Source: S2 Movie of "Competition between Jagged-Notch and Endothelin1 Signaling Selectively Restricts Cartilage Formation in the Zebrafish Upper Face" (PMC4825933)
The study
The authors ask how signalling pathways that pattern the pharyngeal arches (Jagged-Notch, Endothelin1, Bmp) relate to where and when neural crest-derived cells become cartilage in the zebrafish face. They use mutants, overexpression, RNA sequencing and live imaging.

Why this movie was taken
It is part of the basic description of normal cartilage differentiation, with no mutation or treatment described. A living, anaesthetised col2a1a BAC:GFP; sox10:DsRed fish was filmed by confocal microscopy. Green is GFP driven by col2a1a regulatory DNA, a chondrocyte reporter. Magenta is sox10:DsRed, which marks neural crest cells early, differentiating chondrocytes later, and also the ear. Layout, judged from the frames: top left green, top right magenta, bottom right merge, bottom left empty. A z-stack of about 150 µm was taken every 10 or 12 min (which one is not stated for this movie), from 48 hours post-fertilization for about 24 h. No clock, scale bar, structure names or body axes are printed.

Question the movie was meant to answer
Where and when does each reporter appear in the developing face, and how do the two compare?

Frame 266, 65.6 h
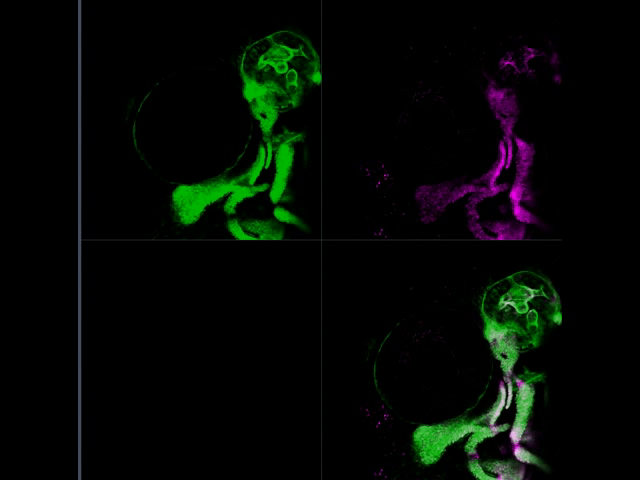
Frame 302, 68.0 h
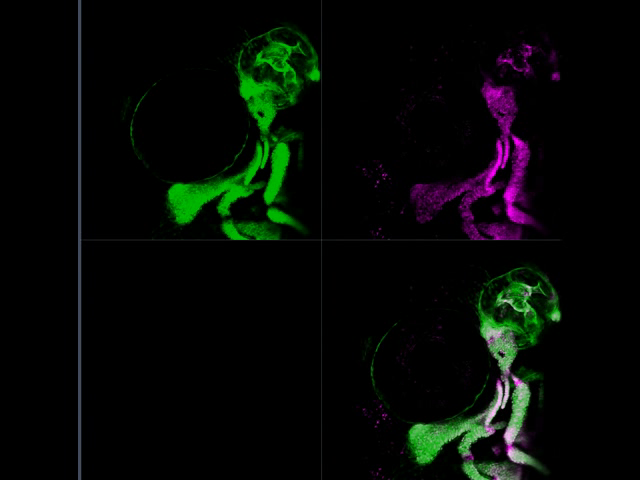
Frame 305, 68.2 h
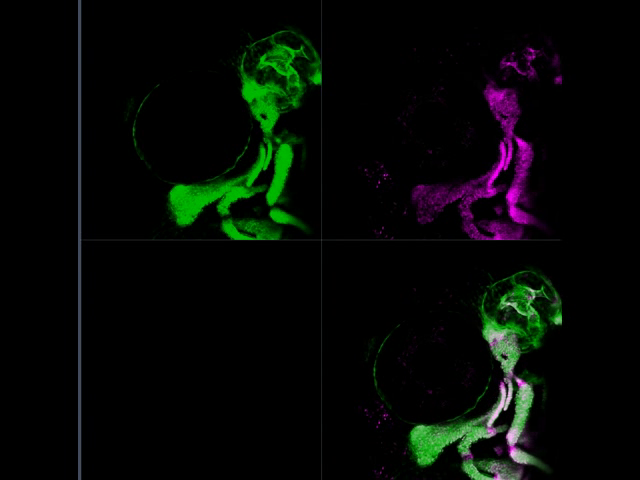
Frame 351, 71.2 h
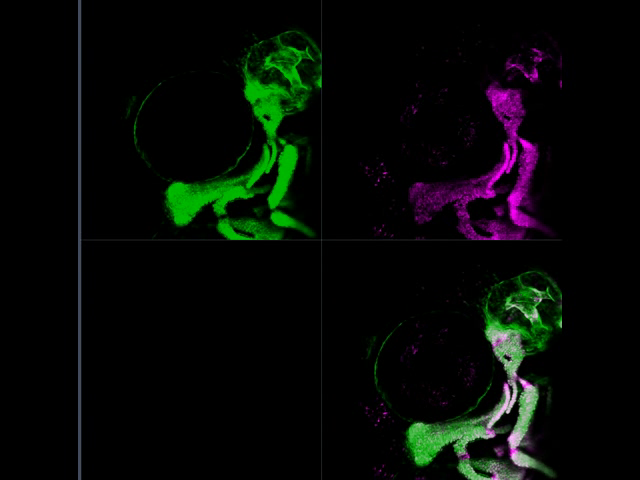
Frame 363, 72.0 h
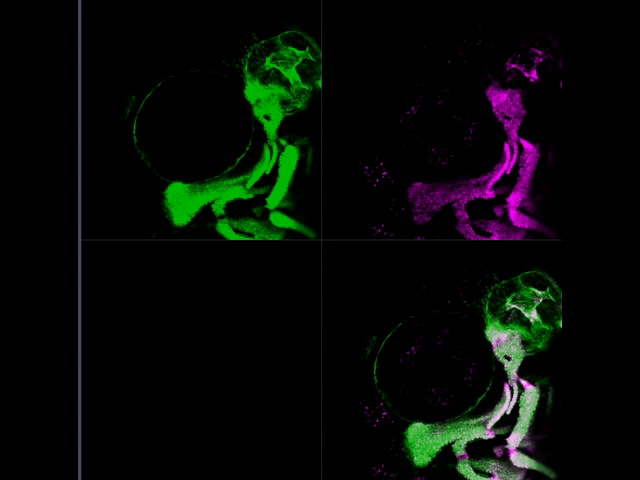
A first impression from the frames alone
Two cartilage fronts approach each other, then stop and leave a DsRed-rich, GFP-poor plug at the probable jaw joint. Seen: the palatoquadrate arm gains GFP down to Meckel's cartilage by about 65 h. The last narrow band then stays GFP-poor to 72 h while DsRed rises in it and GFP strengthens on both sides. Known: jaw joint progenitors are held back from chondrogenesis, for example by Nkx3.2. Inference: sox10 activity and col2a1a activity come apart here. Joint cells may enter an early sox10-active prechondrogenic state and then be blocked before the col2a1a step, rather than never starting the programme. Leftover crest DsRed alone would not easily give a late rise.

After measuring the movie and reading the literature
A collagen-reporter-poor gap in the lower jaw
In one living zebrafish, a narrow stretch of the lower-jaw cartilage switched on a sox10 reporter but showed very little of the type II collagen reporter for about ten hours; it is probably the midline where the two lower-jaw cartilages meet rather than the jaw hinge, where similar cells are already known.

What could not be tested comes first. This is one gap in one fish; the only other movie lacks the collagen reporter; there are no optical sections, gene stains, mutants or frames after 72 h. Site and mechanism are therefore inferences.

What is seen is solid. In 60 of 60 time points over the stated interval, a short stretch of the lower-jaw bend has GFP below a third of its weaker flank's peak, and its DsRed exceeds the flank average. DsRed there rises about five-fold after 62 h. Tissue equally red elsewhere in the face is usually bright green: after 64 h, only 1-4% is as GFP-poor. In 4 of 4 other cartilage regions GFP reached the threshold before DsRed, by 2.4 to 10.8 h; in the gap DsRed came first.

Three measurements go against the first description. The gap does not clearly narrow (rho -0.24), so the approach of fronts was mostly over by 61 h. DsRed rises in the flanks too. And plug GFP is not frozen: it roughly doubles, though from a very low level.

The address is probably wrong. The authors label the limb above the gap Meckel's cartilage and the bar beside the symplectic palatoquadrate. The two limbs form a U, as in the companion movie. I infer that the gap is the midline symphysis, at about 75%. The lower limb is not consistently dimmer, as a deep opposite side should be, which counts against this unless the fish lay obliquely. A separate red spot at the palatoquadrate tip is a better jaw-joint candidate, GFP-poor at 62-64 h but not clearly so later.

The state resembles a known one. Sox10-positive, col2-negative cells define the immature interzone of the larval jaw joint (PMC9296026), and nkx3.2 is expressed in the symphysis (PMC8376051). So a joint-like hold is plausible. Simple delay is a serious rival: the paper reports Meckel's differentiating from proximal to ventral, its S3 Fig shows the ventral tip still co-expressing barx1 and sox9a at 48 hpf, and the GFP drift points the same way. Left-over DsRed alone does not explain the rise, but reporter maturation and cell movement are open.

The source paper does not mention the gap, and its col2a1a panels stop at 60 hpf. What remains new is small: the onset and order of the two reporters at this probable midline joint. Sections through the midline to 96 h, in wild type and nkx3.2 mutants, would separate hold from delay.

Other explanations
1. Late maturation, not a hold: about 35% for the state. For: plug GFP doubles; paper reports Meckel's differentiating proximal to ventral; S3 Fig ventral tip. Against: other regions show GFP first in 4 of 4; width does not clearly shrink. Would be settled by filming later.
2. True Pq-Meckel jaw joint: about 15% for the site. For: a GFP-poor joint is expected; brightness of the lower limb. Against: authors' M and Pq labels; another DsRed-rich, GFP-poor spot at the Pq tip (G 13-22 at 62-64 h) is the better candidate, though its GFP reads 90-130 from about 65.6 h.
3. A break within one Meckel's cartilage, or another site: about 10%. Not separable without sections.
4. DsRed from overlying or contralateral tissue: about 10%. Against: same calibre and texture as the limb. Untested without single sections.
5. Left-over crest DsRed, slow maturation of old reporter, or cells moving in: about 15% together. For: weak diffuse DsRed at 54-58 h. Against: 5-fold rise after 62 h. Photoconversion not available.
6. Offset, gain or saturation: under 5%.

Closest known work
Nearest, PMC9296026 (opened): sox10:eGFP with col2a1aBAC:mCherry in the larval jaw joint; sox10-positive, col2-negative cells are immature interzone, double-positive are mature. Same reporter logic; differs in site (hinge), age 3.5-5.5 dpf, 12-h snapshots.
PMC8376051 (opened): nkx3.2 expressed in symphysis joint; mutants have thick symphyses. Same probable site; no col2a1a time-lapse in passages read.
PMC4951194 (opened): same laboratory and transgenes; trps1:GFP in a subset of sox10:DsRed+ jaw-joint chondrocytes at 3 dpf; Col2a1 excluded from articular chondrocytes later.
PMC9665848 (opened): nkx3.2 enhancer overlaps sox10:egfp in jaw-joint interzone, 44-71 hpf movie.
PMC8811260, PMC9670821, PMC5560048: opened, less close. PMC3698193: opened, no match.
Askary et al. 2015 on Iroquois and immature joint chondrocytes: known by title from PMC4951194 only, not in the open collection, so it may already cover this.
Left as new: the onset and order of the two reporters in this lower-jaw gap at 61-72 h, in one fish.

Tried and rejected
Misregistration (1 px), gain change, view jumps (frames 302, 350), DsRed rise unique to the plug (flanks rise too), progressive narrowing (rho -0.24), flat plug GFP (it doubles), S1 as a repeat (no col2a1a reporter), the palatoquadrate label (against Fig 2). Brightness of the far limb did not clearly support the opposite-side reading and lowered its probability. A guessed id for Askary 2015 returned an unrelated paper.

